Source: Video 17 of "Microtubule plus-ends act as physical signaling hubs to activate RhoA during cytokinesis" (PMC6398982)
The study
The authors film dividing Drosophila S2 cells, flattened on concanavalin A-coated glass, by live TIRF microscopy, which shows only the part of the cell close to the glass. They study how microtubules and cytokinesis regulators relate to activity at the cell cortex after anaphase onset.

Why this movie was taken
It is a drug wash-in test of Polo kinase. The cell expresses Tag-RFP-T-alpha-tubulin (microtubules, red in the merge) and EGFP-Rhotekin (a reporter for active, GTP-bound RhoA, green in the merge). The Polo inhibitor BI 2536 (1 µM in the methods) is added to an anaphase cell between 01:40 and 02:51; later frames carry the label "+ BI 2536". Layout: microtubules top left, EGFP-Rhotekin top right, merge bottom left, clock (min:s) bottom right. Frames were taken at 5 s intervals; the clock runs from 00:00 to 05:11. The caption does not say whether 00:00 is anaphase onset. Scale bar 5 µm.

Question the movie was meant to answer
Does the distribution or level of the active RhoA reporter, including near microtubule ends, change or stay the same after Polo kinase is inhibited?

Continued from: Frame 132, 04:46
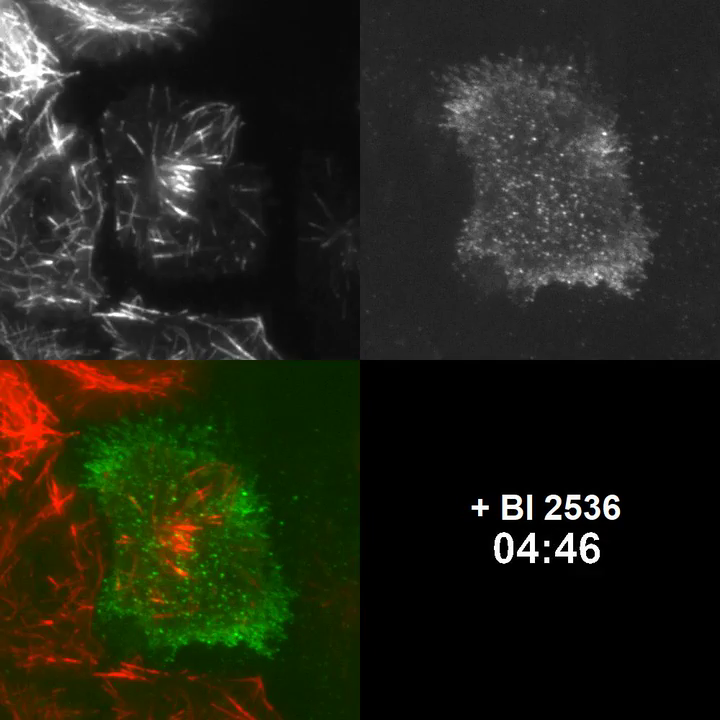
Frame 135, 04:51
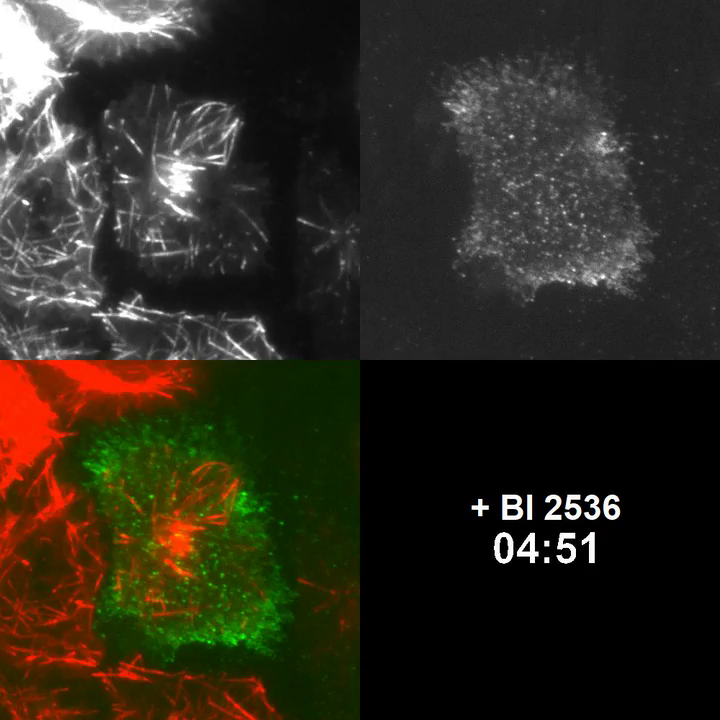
The dividing cell keeps its reporter pattern for another 5 s, now at least 120 s into BI 2536. Recognisable Rhotekin puncta at mid-cell and in the sparser half hold their positions and brightness. Tubulin brightens in the dividing cell and its interphase neighbours together, so no burst of polymerisation is needed.

In the brighter signal, the radial aster again shows its curved outer bundle and the straight segments running between it and the comb. These were mostly dimmed, not lost, at 04:46. The comb's segments now blur into one bright mass, but the oblique segment beside it stays separate, so extra bundling cannot be inferred. Short segments near the sparser half's edges also persist, showing that microtubules still occupy the cortex there.

No Rhotekin patch grows around these microtubules, and no clear furrow ingression is visible.

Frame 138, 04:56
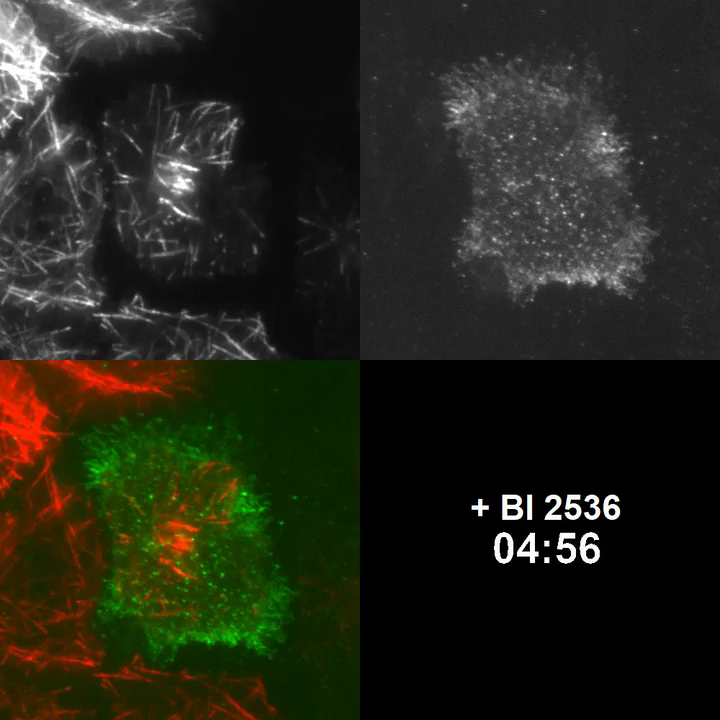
At least 125 s into BI 2536, the dividing cell brightens its reporter slightly at one place only, the margin beside the curved outer microtubule bundle, by about 10% over these 5 s. The puncta and the other margins do not share the rise. Microtubules of the radial aster end close to this edge, so it could be a site where tip-linked RhoA activity survives Polo inhibition, but a membrane fold pressed to the glass would look the same.

Tubulin dims in this cell and its interphase neighbours together while the puncta stay equally sharp, so this is not general depolymerisation. With less glare, the mid-cell comb resolves again into several short, roughly parallel segments, with the oblique one still separate, confirming that its merged look at 04:51 was not extra bundling. A long segment near one margin of the sparser half is reduced to a short remnant while the comb stays bright. Its plus end may have shrunk or lifted from the glass, but dimming could exaggerate the loss.

The puncta beside the comb neither spread nor form a new focus, and no clear furrow ingression is visible.

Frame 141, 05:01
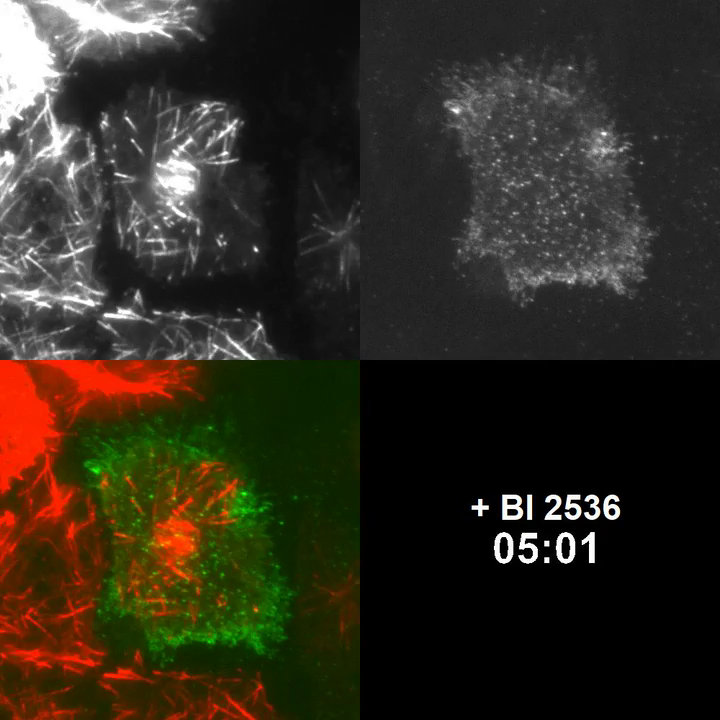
The dividing cell keeps its reporter pattern at least 130 s into BI 2536, while single microtubules go on turning over near the glass. Tubulin brightens in this cell and its interphase neighbours together, so the comb's merged look is not new bundling.

The remnant near the margin of the sparser half does not lengthen again in this brighter signal, which supports real shrinkage or lifting from the glass at 04:56, not just dimming. Compact dots lie nearer the corner. They are probably tips dipping into the TIRF layer, and no Rhotekin patch forms around them.

The margin beside the outer microtubule bundle keeps the brightness it gained at 04:56, so that rise was not a single-frame flicker. A small spot on the opposite ruffle of the radial-array half also brightens while the rest of that ruffle stays dim. With no matching change at mid-cell, local RhoA activity and membrane folds both remain possible. No clear furrow ingression is visible.

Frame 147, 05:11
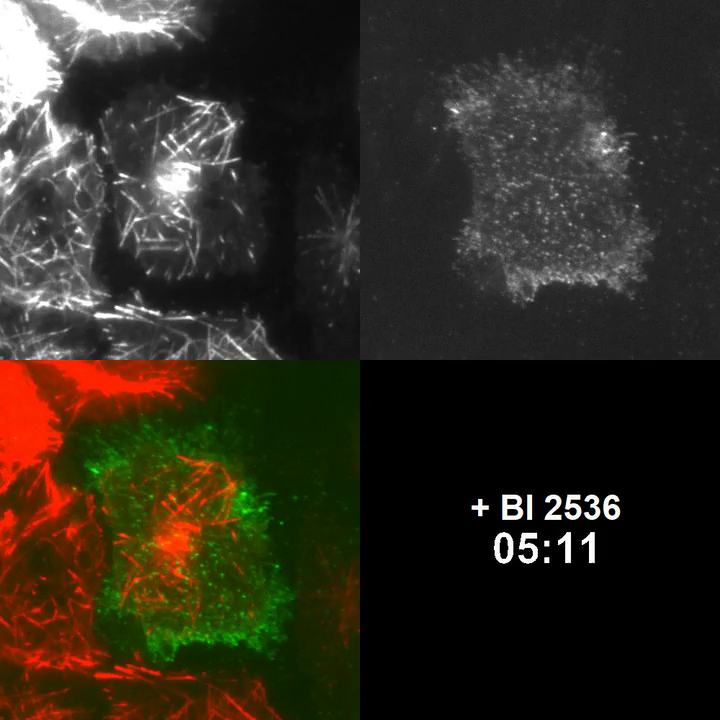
By the end of the movie, at least 140 s into BI 2536, the dividing cell has lost reporter from most of its margin while its microtubules still explore the cortex. Since 02:51, diffuse Rhotekin has fallen by more than half on the ruffle beyond the radial array and by nearly half at the corner of the sparser half, against about 30% in the interior. Margin enrichment has almost gone there. Because bleaching should not favour the margin, and margin patches strengthen over a comparable period in an untreated cell of the same study, RhoA-GTP near astral tips has probably declined without Polo activity.

One site does the opposite. The margin beside the outer microtubule bundle, where aster microtubules end, has brightened by about a third since 02:51. Residual tip-linked RhoA activity or a membrane fold could explain it, so the loss is not complete everywhere.

In the sparser half, the compact dots near the corner disappear by 05:06 and several short tips appear by 05:11. The radial aster loses segments on one side while sharp, crossing segments persist toward its outer bundle, so growth and shrinkage continue. No patch forms around the new tips or the mid-cell comb. The puncta are dim and no longer merged, much as puncta become without a drug. No clear furrow ingression is visible.

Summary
The anaphase S2 cell carries EGFP-Rhotekin in two pools: fixed puncta crowded at mid-cell and a diffuse signal on the ruffled margins that astral microtubule tips approach. In animal cells generally, microtubule-associated centralspindlin and Polo help Ect2/Pebble activate RhoA, which drives furrowing. Before the drug (00:00–01:40), the ruffle beyond the radial array brightens by about 14% while mid-cell signal loses about a third. The puncta do not follow microtubules.

By 02:51 BI 2536 is present and the radial array has reorganised, with short, thick segments gathering at mid-cell. Microtubules continue to grow and shrink. From 02:51 to 05:11 most margins lose about half their Rhotekin, more than the interior, and the puncta fade in place. One margin, beside the outer microtubule bundle, brightens instead. A dense tubulin focus ends at mid-cell with no Rhotekin patch beneath it. No clear furrow ingression is visible at any time.

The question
The reporter changes after Polo inhibition: margin enrichment near astral tips falls at most sites. Rhotekin on the ruffle beyond the radial array drops by about 57% between 02:51 and 05:11, against about 30% in the interior, so its enrichment over the interior nearly vanishes (compare 01:40, 02:51 and 05:11). The corner of the sparser half loses nearly half. Bleaching alone would not take more from the margin, and in an untreated cell of the same study margin patches strengthen over several minutes while the interior dims. This supports a need for Polo in sustaining RhoA activity near microtubule tips. In another BI 2536-treated cell of the study, Rhotekin also fades over several minutes while MKLP1 stays at the cortex, so the partial loss by 05:11 fits an early stage.

The fading mid-cell puncta are weak evidence, because similar puncta fade without a drug. Limits are one cell, no vehicle wash-in here, the focus change across the 71 s gap, shifting microtubule contacts and one margin that brightens.

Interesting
1. Rhotekin on the margin beside the curved outer microtubule bundle rises by about a third from 02:51 to 05:11 while other margins fall. It could be tip-linked RhoA activity that escapes Polo inhibition, or a membrane fold. The rise is clear; its meaning is not. A membrane marker imaged with anillin or myosin II, and local bundle disruption, would test it.

2. Rhotekin puncta keep their positions and lie near microtubules about as often as chance predicts. Similar puncta occur in an MKLP1-depleted cell of the study, and spots outside this cell fade to about the same extent. They are probably not RhoA-GTP made by centralspindlin, and may be reporter clusters or vesicles held near the glass. FRAP, a non-binding Rhotekin mutant and Rho1 inhibition would test this.

3. Microtubules concentrate into short, thick segments at mid-cell from 02:51, ending as a dense focus. Polo inhibition, anaphase progression or part of the spindle nearing the glass could cause it. The change is clear, though display saturation exaggerates it late; the cause is a guess. Vehicle wash-ins, plus-end and midzone markers, and confocal depth would separate these.

